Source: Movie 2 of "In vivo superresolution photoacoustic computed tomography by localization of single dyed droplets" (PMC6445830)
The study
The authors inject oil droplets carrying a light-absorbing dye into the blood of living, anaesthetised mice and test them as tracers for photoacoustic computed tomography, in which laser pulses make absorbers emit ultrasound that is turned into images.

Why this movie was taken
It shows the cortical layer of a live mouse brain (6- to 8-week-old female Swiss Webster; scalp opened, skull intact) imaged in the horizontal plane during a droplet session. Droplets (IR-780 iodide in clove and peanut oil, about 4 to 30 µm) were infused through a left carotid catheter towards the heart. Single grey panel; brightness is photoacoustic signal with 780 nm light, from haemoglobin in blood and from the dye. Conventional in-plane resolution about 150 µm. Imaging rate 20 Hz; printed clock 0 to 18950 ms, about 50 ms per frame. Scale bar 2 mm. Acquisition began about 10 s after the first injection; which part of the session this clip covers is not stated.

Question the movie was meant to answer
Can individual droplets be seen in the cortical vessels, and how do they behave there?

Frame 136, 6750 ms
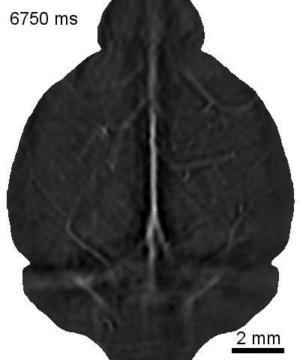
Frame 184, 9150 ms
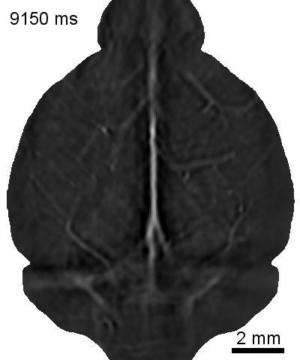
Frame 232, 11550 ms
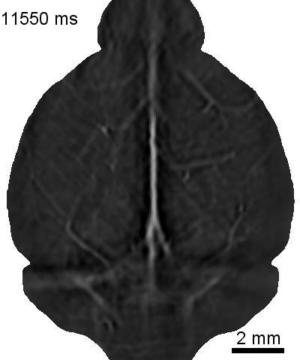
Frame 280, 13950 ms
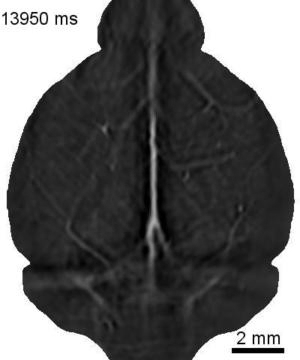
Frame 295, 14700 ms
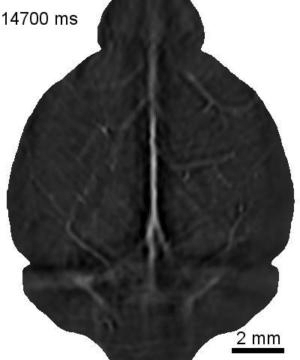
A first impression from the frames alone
Dye signal forms an elongated streak, possibly one large droplet drawn out into a slug in a narrow vessel. Frames 185 and 195 show a bright oblique streak roughly 0.5 mm long, well beyond the stated 150 µm resolution, while most other cortical spots are compact. It is among the brightest signals outside the sinus, yet haemoglobin shows no vessel there. Dye in one droplet scales with its volume, so a large droplet should be unusually bright. By geometry, a 30 µm droplet forced into a 6 µm wide tube would be about 500 µm long, a similar length. Fitting a large oil droplet into so fine a tube needs high capillary pressure, which could also explain why the signal stays at one stretch for about half a second before moving. A close train of several droplets, or a streak-shaped reconstruction response, remains possible.

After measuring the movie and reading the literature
Bright streak is probably several droplets, not one
A bright half-millimetre streak in a mouse brain is more likely a few neighbouring dye droplets blurred together than one large oil droplet squeezed into a long plug, although only two of its seven elongated frames clearly show separate droplets.

Oil droplets wide enough to jam in a capillary might be squeezed into long plugs. The first reader proposed this for a bright oblique streak left of the sagittal sinus fork.

Two limits come first. The frames shown are probably processed, and no phantom point at this position exists, so the decisive tests cannot be run. And only 2 of the 7 elongated frames clearly separate several droplets from one slug.

The streak is real. In frames 185, 189 and 195 it is about 420, 510 and 550 µm long and 140-150 µm wide, far above background, where the median image shows no vessel. But it is intermittent: signal is present in 23 of 38 frames over about 1.8 s, and nearly absent in 184, 190-192, 197 and 203. Frames 188, 193 and 194 show mainly one spot of ordinary size, about 260 x 140 µm. Frames 186, 187 and 198 show mainly another, some 0.2-0.25 mm up-left. Both appear as separate peaks in 189, and two peaks are again separate in 205. Summed signal is 1100-1700 when one dominates and 2600-3200 in 185, 189 and 195.

A direct comparison gives a mixed result. Two points beat a uniform slug beyond 90% of control spots in 189 and 205. In 185 and 195 they win by only 2-3%, within the control range, and a slug of 400-512 µm fits nearly as well. Ordinary spots also usually prefer two points (33 of 45), so small preferences mean little.

The best reading is therefore two or three neighbouring droplets, at about 65%; a single slug is about 10%. The brightest peak shows no trend early, then moves up-left at about 0.9 mm/s after frame 192. This fits the authors' remark that large droplets became momentarily trapped and were then cleared. Number, size, vessel calibre and the cause of the grouping are untested, and independent motion of the two spots was not shown.

The blinking is probably not flow physiology. Dwelling spots elsewhere, and in coronal Movie 4, switch between two levels, whereas phantom tracks in Movie 1 look continuous. The Methods subtract adjacent frames and threshold, and Figs 3 and 5 overlay extracted droplets on a baseline. That Movie 2 was made so is my inference. If so, part of an object may be hidden in any frame, which weakens the evidence from compact frames.

The source paper already covers trapping, out-of-focus shapes and rejection of clusters, but not this streak. Later work with 5 µm droplets reports rare arrest. Half-millimetre oil slugs in cortex are neither shown here nor fully excluded. Raw frames, or two-photon imaging of size-sorted droplets, would decide.

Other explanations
1) One 30 µm droplet as a 0.5 mm slug: about 10%. For: the arithmetic holds (30 µm sphere in a 6 µm tube = 500 µm); a uniform-slug fit gives 400, 503 and 512 µm in 185, 189 and 195, and in 185 and 195 is within 2-3% of the two-point fit. Against: 189 and 205 split; compact frames of ordinary size; signal about halves in them. These last two assume nothing is hidden by display processing.
2) A trapped large droplet or clump breaking up: about 13%. For: no net movement, then slow movement; the paper mentions momentary trapping, and splitting in the lung. Against: no parent object or break-up seen; A and B already separate by 185-186.
3) Streak-shaped reconstruction or out-of-focus response alone: about 7%. For: ordinary spots are about 1.65:1 and the paper describes moon-shaped out-of-focus droplets. Against: same-place spots are only 260 µm long in 188 and 193; a droplet at another depth could still differ. It does contribute basic elongation.
4) Unrelated fast droplets each crossing once: about 4%. Against: steps between consecutive on-frames smaller than shuffled (median 1.75 vs 5.7 px, p = 0.006). For: some steps are 6-10 px.
5) Motion blur: about 1%; the pulse is 12 ns.

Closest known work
PMC6445830 (source, opened) is nearest: same movie, momentary trapping of large droplets, clusters rejected by roundness. What is left: only the description of this one streak as several droplets, and the apparent display blinking.
PMC10275987 (opened by keyword): 5 µm dye droplets in mouse brain; distorted shapes in two-photon images attributed to motion, under 1% arrested, seen as circular dots; says bodies of about 30 µm are likely to arrest in capillaries. Smaller droplets, and no long slugs in the passages read.
PMC6592909 (opened): commentary on the source; nothing on streaks.
Not opened, search listing only: PMC6667465 (gas emboli), PMC12799139 (microbubbles and capillary stalling).
Searches for oil or fat slugs in cerebral microvessels returned nothing relevant; that is weak evidence of absence.

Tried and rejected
Two-point versus slug fit as proof by itself: rejected, since 33 of 45 ordinary spots also prefer two points. Global laser flicker: sinus and tissue do not covary with the event. Heartbeat-paced flicker: 6.25 Hz peak no stronger than shuffled (p = 0.83). One fixed streak-shaped response: same-place spots are half as long. Faint residual in off-frames (5-10 levels) as a hidden slug: cannot be told from compression ghosts or suppressed signal. Tangential-elongation test of other spots: weak (median 26-29° off tangential). A steady drift over the whole event: weak (rho -0.42, p = 0.048), none in the early part (p = 0.38). First run failed on an import.

